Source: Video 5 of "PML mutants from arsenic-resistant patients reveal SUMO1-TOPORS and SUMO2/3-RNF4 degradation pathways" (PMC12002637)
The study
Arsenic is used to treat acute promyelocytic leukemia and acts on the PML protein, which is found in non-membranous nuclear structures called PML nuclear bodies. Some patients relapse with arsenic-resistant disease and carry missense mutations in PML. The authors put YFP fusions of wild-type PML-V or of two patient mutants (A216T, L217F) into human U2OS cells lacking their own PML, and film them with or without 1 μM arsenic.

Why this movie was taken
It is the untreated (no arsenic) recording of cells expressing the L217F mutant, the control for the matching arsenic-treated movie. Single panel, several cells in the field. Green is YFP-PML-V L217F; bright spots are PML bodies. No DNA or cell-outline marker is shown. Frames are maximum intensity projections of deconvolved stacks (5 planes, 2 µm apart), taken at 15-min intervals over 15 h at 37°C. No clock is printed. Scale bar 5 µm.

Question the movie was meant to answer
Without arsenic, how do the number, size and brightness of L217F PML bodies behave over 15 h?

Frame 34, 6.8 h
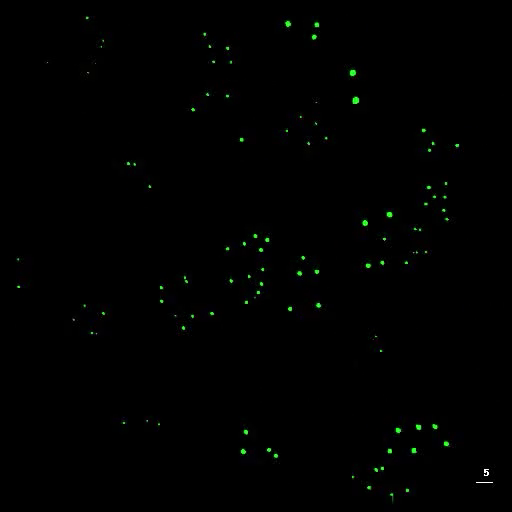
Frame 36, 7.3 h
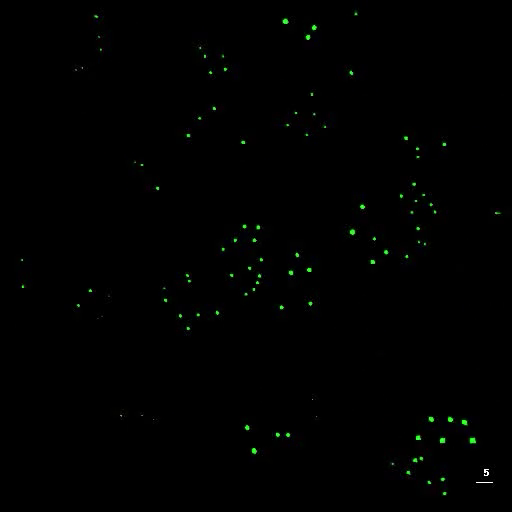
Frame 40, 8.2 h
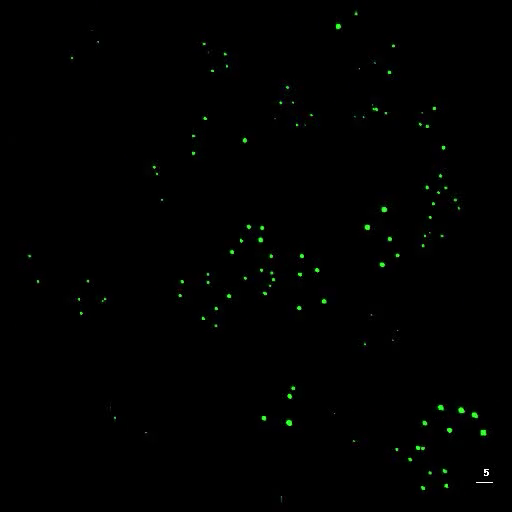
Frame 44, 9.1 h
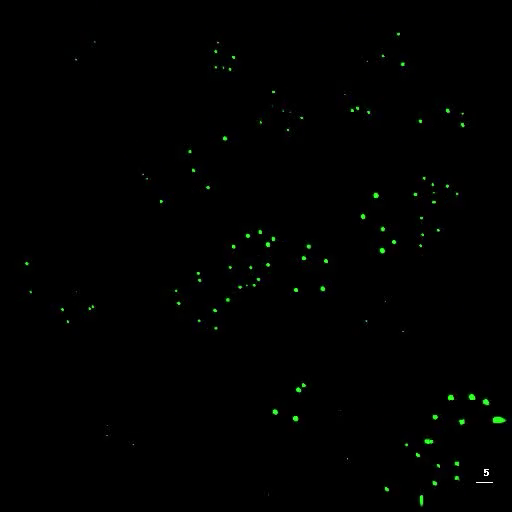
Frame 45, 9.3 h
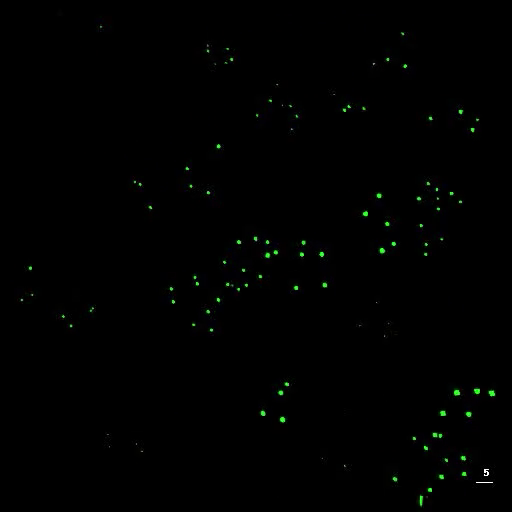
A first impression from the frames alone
L217F bodies drop out of view and return as many small ones, instead of persisting as large mitotic clumps. Seen: two bodies over 2 µm are present at 6.8 h and gone at 7.0 h. About six small bodies are there by 8.0 h, and two adjacent clusters about 14 µm apart by 8.2 h. The lower nucleus goes from three bodies to none at 11.1 h, then to two loose groups by 12.3 h. Established: PML bodies in dividing cells normally lose partners and aggregate into fewer, larger bodies, and B-box 2 disruption is reported to abolish those aggregates while sparing interphase bodies (PMC6721746). Inference: L217F may have a cell-cycle-specific scaffold defect that is hidden in interphase and independent of arsenic.

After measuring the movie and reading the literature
Mutant PML bodies vanish briefly, probably during division
In 2 of 2 cells checked that carry the L217F form of PML and regain signal, the nuclear spots disappear for one 15-minute frame and come back as smaller spots, in one cell as two clear groups; this looks like cell division, but the movie cannot tell whether the spots dissolved or only left the thin imaged layer.

The deciding tests cannot be run on this movie: it has no separate z-planes, no bright field, no DNA marker, and its background is clipped to zero. A mitotic defect of L217F is therefore untested.

What is seen holds in 2 of 2 cells. In the upper cell, two bodies of 2.8-2.9 µm are present from the first frame. At frame 34 they measure 2.3-2.4 µm; at frame 35 nothing is left. One 1.3-1.5 µm body shows at frames 36-38, six of 0.7-1.3 µm at frame 39, and two groups about 15 µm apart at frame 40. In the lower cell three bodies shrink, vanish at frame 53 and return from frame 54 as more, smaller ones, without clear pairing. Every fifth frame is a repeat, so each blank is one 15-min time point. Neighbours are steady. Division is the likeliest setting, an inference.

PML bodies are normally carried through mitosis as a few clumps. Did L217F dissolve them, or did the rounded cell rise out of a stack of five planes 2 µm apart? One A216T cell in arsenic shows that the second can happen: six bodies merge into two large ones, the view is almost blank for one frame, and a large body is back in the next, followed by two daughter groups. That returning body is judged by eye, as the measuring box cut it. Wild type is split. One cell keeps clumps of 2.7-2.9 µm in view while more than half its signal is missing at the lowest point. Another falls to one or two clumps and fades to specks.

Against focal dropout: both L217F cells go fully blank, the lower one loses half its signal a frame earlier, and 0 of 2 regain a large clump, compared with 1 of 2 wild-type cells and 1 of 1 A216T cell. These counts are too few to separate the genotypes, and the A216T cell had arsenic. Two further L217F cells fade over about an hour and do not return, so not every loss here is a division.

The source paper does not discuss mitosis in the passages searched; Fig. 1, the figure for these videos, plots field averages. The nearest paper opened, a review, reports that two B-box 2 mutations from arsenic-resistant patients abolish mitotic clumps. L217F would be a further case. I put focal dropout at 60% and true dispersal at 35%. The authors' bright-field references and z-planes would be the cheapest test, followed by deeper stacks with a DNA marker and total YFP per cell.

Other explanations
1. True dispersal: L217F cannot form or keep mitotic clumps (about 35%). For: 0 of 2 L217F cells show a body over 1.8 µm afterwards, against 1 of 2 wild-type cells (2.7-2.9 µm) and 1 of 1 A216T+As cell (2.0-2.3 µm); sibling B-box 2 mutants are reported to lose clumps (PMC6721746). Against: 0 of 2 versus 2 of 3 is no evidence by count (one-sided exact p = 0.3, hand arithmetic); one wild-type cell also keeps no clump; a single 1.3-1.5 µm body is visible at frames 36-38; dispersed YFP cannot be seen.
2. Ordinary post-mitotic reassembly into more, smaller bodies: explains the return in any genotype (review; seen in WT and A216T+As). Compatible with both readings and needs no L217F defect.
3. Lifting, death or movement out of the layer (about 5% for events 1-2; favoured for the two central cells of frames 61-69 that do not return, though late mitosis stays open).
4. Bad or spliced frames, bleaching, whole-field drift: excluded, neighbours are steady.

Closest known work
PMC6721746 (opened; review 'PML Bodies in Mitosis'): wild-type bodies persist and aggregate in mitosis (MAPPs), then become cytoplasmic G1 assemblies (CyPNs). B-box 2 disruption of EYFP-PML-I in HaCaT abolishes both while interphase bodies remain, and two B-box 2 mutations from arsenic-resistant patients fail to support them (its refs 50 and 134; primary papers not opened, and the passages read do not name the residues). Same: B-box 2 arsenic-resistance mutation, behaviour at division, no arsenic needed. Different: L217F, PML-V, PML-null U2OS, no DNA marker, thin stack. Left as new, if real: L217F as a further example, and one A216T cell that does clump.
PMC12002637 (source; passages and Fig. 1 opened): interphase body differences only.
Search openings only, not opened: PMC13649554, PMC10005898, PMC3889398, PMC2854101.

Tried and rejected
Automatic search for sudden local signal loss in all six movies. Of the hits inspected, several were movement, not loss: main frames 26-28, A216T frames 38-39 (group shifted and intact), L217F+As frames 18-20. Many other hits were not inspected, so counts are not used as rates. Frame repeats and the spliced tail were removed. Sub-threshold signal was sought in the blank frames; the background is clipped to zero, so this null says nothing about dispersed YFP. The idea that the two largest bodies are mitotic clumps was rejected: they are present from frame 1.

